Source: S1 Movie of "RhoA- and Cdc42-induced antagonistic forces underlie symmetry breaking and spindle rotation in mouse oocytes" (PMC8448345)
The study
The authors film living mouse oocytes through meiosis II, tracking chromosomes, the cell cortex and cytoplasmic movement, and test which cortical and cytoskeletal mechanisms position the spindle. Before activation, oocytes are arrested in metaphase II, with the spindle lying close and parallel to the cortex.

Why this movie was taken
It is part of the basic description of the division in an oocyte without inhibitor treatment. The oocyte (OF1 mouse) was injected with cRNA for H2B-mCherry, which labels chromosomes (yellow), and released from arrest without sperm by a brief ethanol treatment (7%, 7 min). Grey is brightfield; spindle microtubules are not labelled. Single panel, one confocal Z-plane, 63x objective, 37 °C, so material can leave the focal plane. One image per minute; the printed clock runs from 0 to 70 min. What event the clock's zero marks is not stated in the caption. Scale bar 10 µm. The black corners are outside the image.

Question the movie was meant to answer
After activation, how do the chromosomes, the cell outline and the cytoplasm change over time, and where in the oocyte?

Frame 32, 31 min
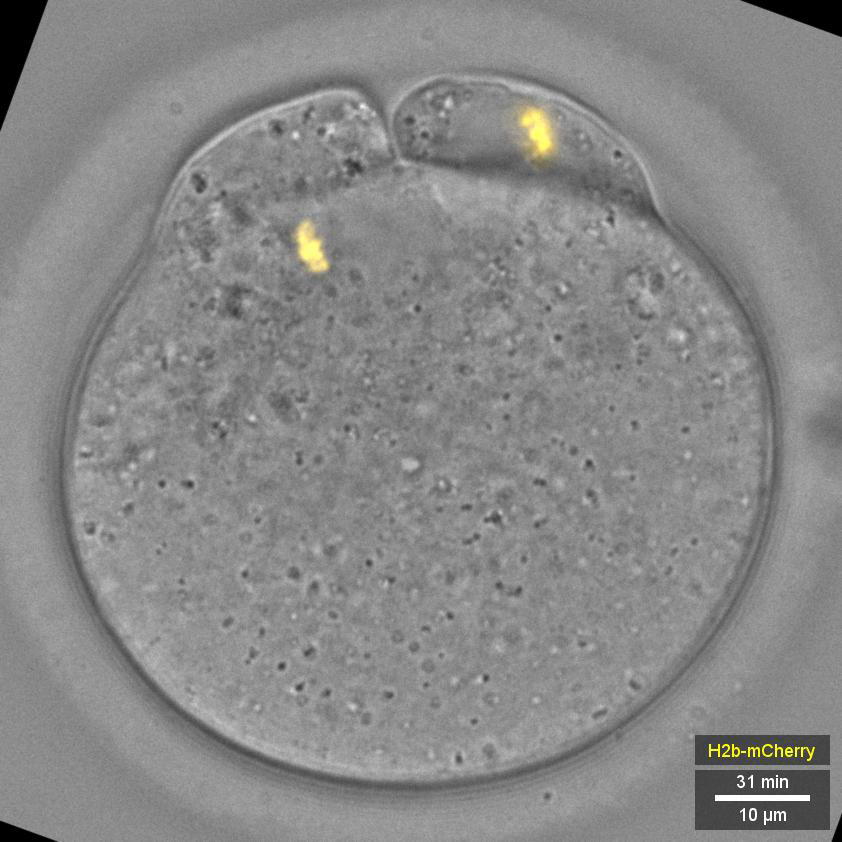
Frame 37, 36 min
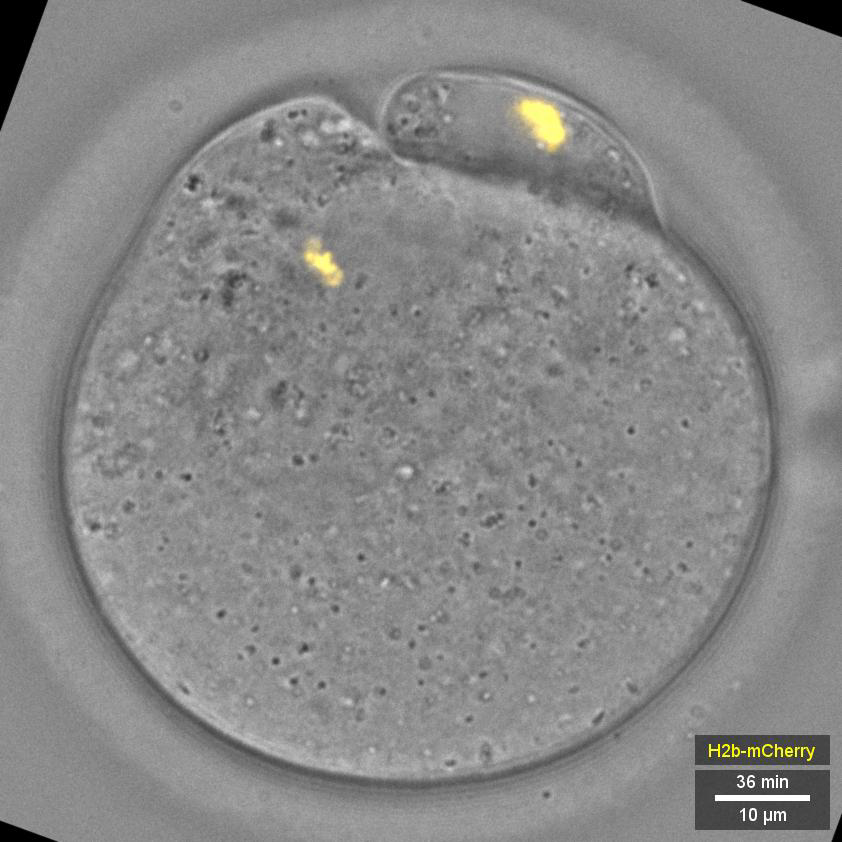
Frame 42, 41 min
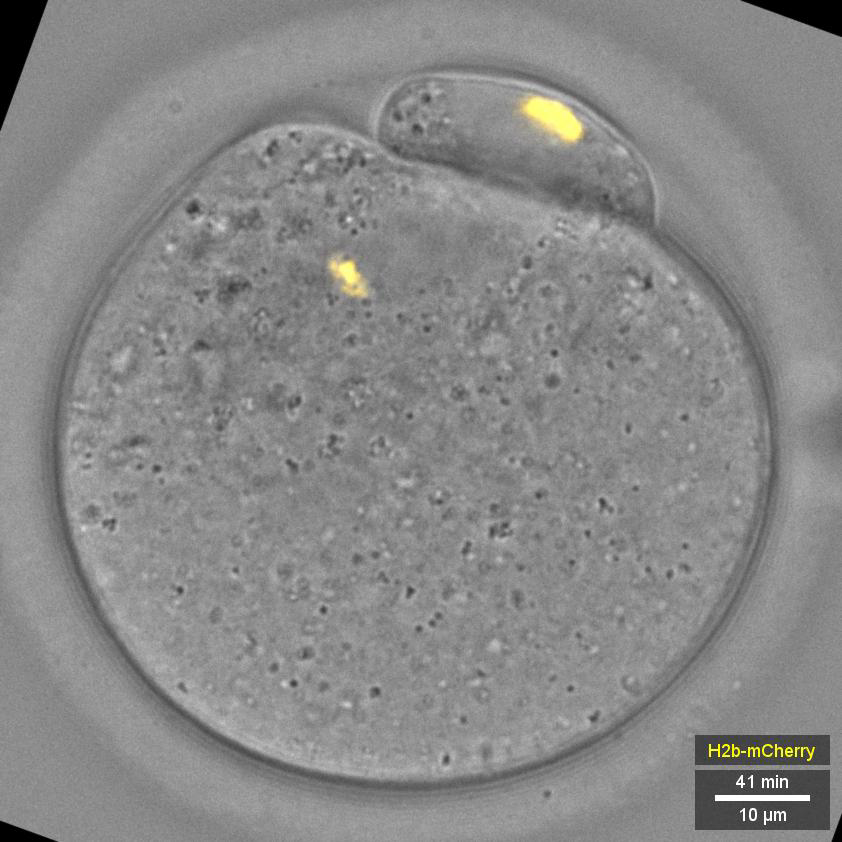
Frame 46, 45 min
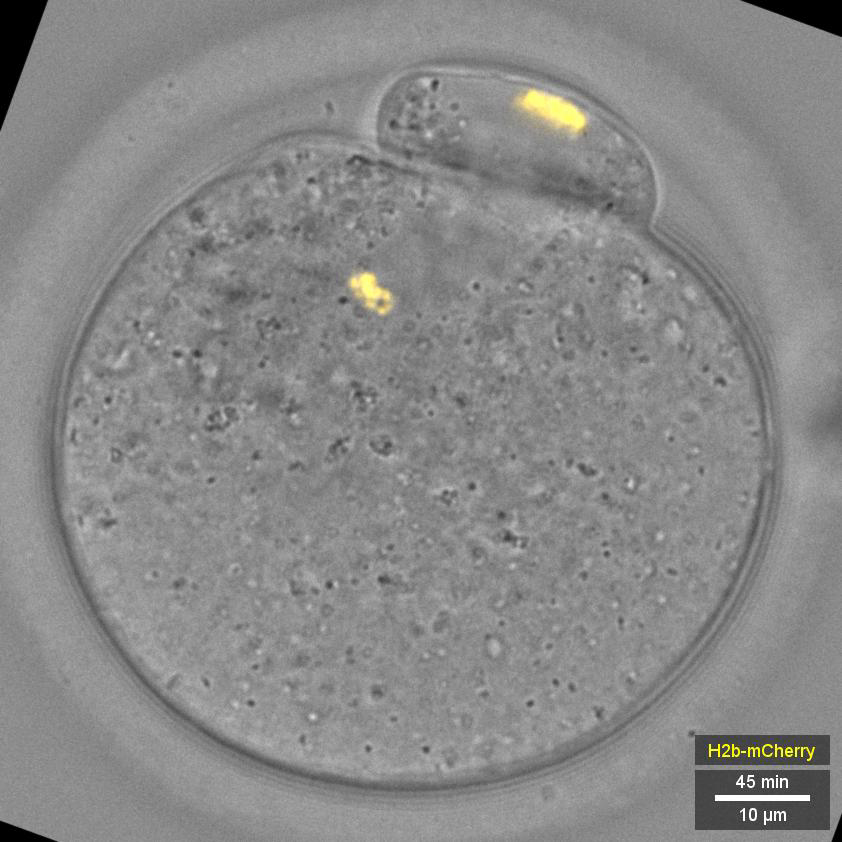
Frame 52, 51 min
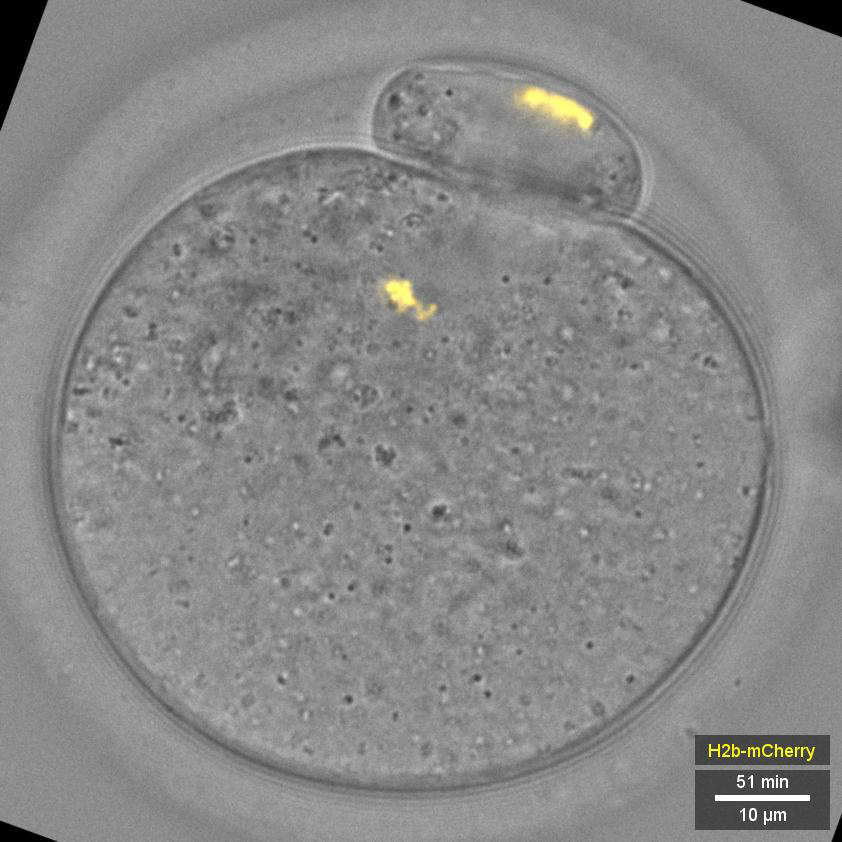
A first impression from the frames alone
A second acceleration of spindle rotation coincides with rival-dome collapse. Seen: the notes measure turning slowing to about 1° per minute by 36-41 min, then rising to about 1.7° per minute at 41-45 min while chromatid separation is constant. Nearby cytoplasm streams from the emptying dome in the same direction, and both fade together after 48 min. Inference: rotation may have two mechanical phases, one tied to furrow ingression and one to cytoplasm returned by the dome. The turning spindle dragging cytoplasm is the alternative.

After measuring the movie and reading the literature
Egg spindle turns in two uneven bursts
In this mouse egg the chromosome axis slows and then turns faster again while the rival bulge collapses, but in the two other eggs where both could be scored the second burst peaked after most of the bulge had gone, so the cause is untested.

The tests that would decide cause could not be run: 3D angles, blocked dome collapse, and a microtubule label in this oocyte. What follows concerns timing.

After activation the chromatid sets separate under two cortical domes; one becomes the polar body and the other collapses. The axis turned at 1.36 degrees/min from 21 to 31 min, slowed to 0.96±0.10 at 36-41, rose to 1.64±0.20 at 41-45 and stopped after about 48 min. Removing frames with a dim inner set leaves the rise (0.97 to 1.57). Against it, a break test with realistic correlated noise is weak (p=0.04-0.18), and the angle is a projection. The inner set makes the increase. Dome retreat and flow begin at 34-36 min, slightly earlier, and end near 48. The coincidence, and its order, therefore fit the reader's idea in this cell.

A clear second burst occurs in 3 of 5 uninhibited oocytes counting this one; S6 early shows no significant rise and S6 late is irregular. It peaks during main dome collapse in 1 of 3 scoreable cells. The MAP4 oocyte (S2) lost its dome at 26-38 min, during its first and fastest burst; its second, near 58 min, came with a flat cortex and a bent, pinched spindle. In S8 the dome mostly flattened while turning slowed, and the second burst peaked at 42 min, though the outline still sank a little after 44 min. One Cdc42T17N cell also turned twice.

Flow evidence cuts both ways. The inner set moves faster than its surroundings (0.64-0.74 against 0.24-0.43 µm/min at 40-46 min), so it is not simply carried. But between 34 and 40 min both speed up by about 0.3 µm/min, which a push from the dome would predict.

I lean to a late spindle or furrow event, such as bending and neck narrowing, that overlaps collapse here (about 45%), with a dome push close behind (30%). Bending was seen in only one labelled oocyte, S2, and its causal role is inferred.

The paper already reports late collapse and its flow, plotted for this oocyte, and after a referee's request claims only correlation. It plots no turning rate; logistic fits and averaging would hide a second burst, though its one raw example shows none. The nearest other paper opened gives protrusion and furrow forces without rate phases in the passages read. What remains new is the dip and rise itself. Wang et al. 2020 was not read.

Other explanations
(1) Cytoplasm returned by the dome adds a push to the inner half-spindle (about 30% for S1). For: order, direction and matching increments of flow and set speed in S1; S2's first burst coincides with collapse. Against: S2's second burst has no dome left; S8's dome mostly flattens while turning slows; Cdc42T17N. (2) The turning spindle drags cytoplasm (about 15%). For: from 36 to 46 min the set moves at 0.49-0.74 and its surroundings at 0.24-0.43 µm/min. Against: dome retreat starts before the rate rises. Lead-lag is only 2-4 min, and flow was matched to whole pixels with 6-12 windows, so direction of cause is not settled. (3) Projection, focus or noise (about 10%): single plane, brightness fluctuates, trailing lobe, length falls 7% by 50 min, break test not significant with realistic correlated noise. Against: unchanged by threshold or removal of dim frames; two bursts also in projection movies S2 and S8. (4) Rigid drift, up to about 14 px over 70 min: cannot alter the angle; whole-cell rotation was not excluded.

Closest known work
PMC8448345 (source, opened): same collapse and late flow in the same oocyte; left as new is only the measured dip and rise in turning rate. PMC3179692 (opened by passages), nearest other paper: cap protrusion and unilateral furrow together rotate the spindle, then bilateral furrows close; same sequence of forces; the passages read give no rotation-rate phases and no role for collapse of the rival dome. Wang et al. 2020 Sci Adv (asymmetric hydrodynamic forces at the spindle ends): known only through the source paper's account, not found in search, not opened; it may contain related rate curves. PMC7341875 (search abstract only): transient acceleration of spindle translation after anaphase onset, a different movement.

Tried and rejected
First segmentation was captured by the yellow caption and discarded; checks failed. In a check, S6 late and S2 were caption-contaminated; redone with tighter crops in a check. The S10 control was first counted as a further repeat, then rejected because its trace matches S2. Dome-edge tracking jumps on single rays, so smoothed speed and kymographs are used. S8 before 8 min (overlapping sets) and Cdc42T17N after 78 min (fading set) ignored. 'The set outruns the flow, so flow cannot explain the burst' was dropped on checking: the increments match.

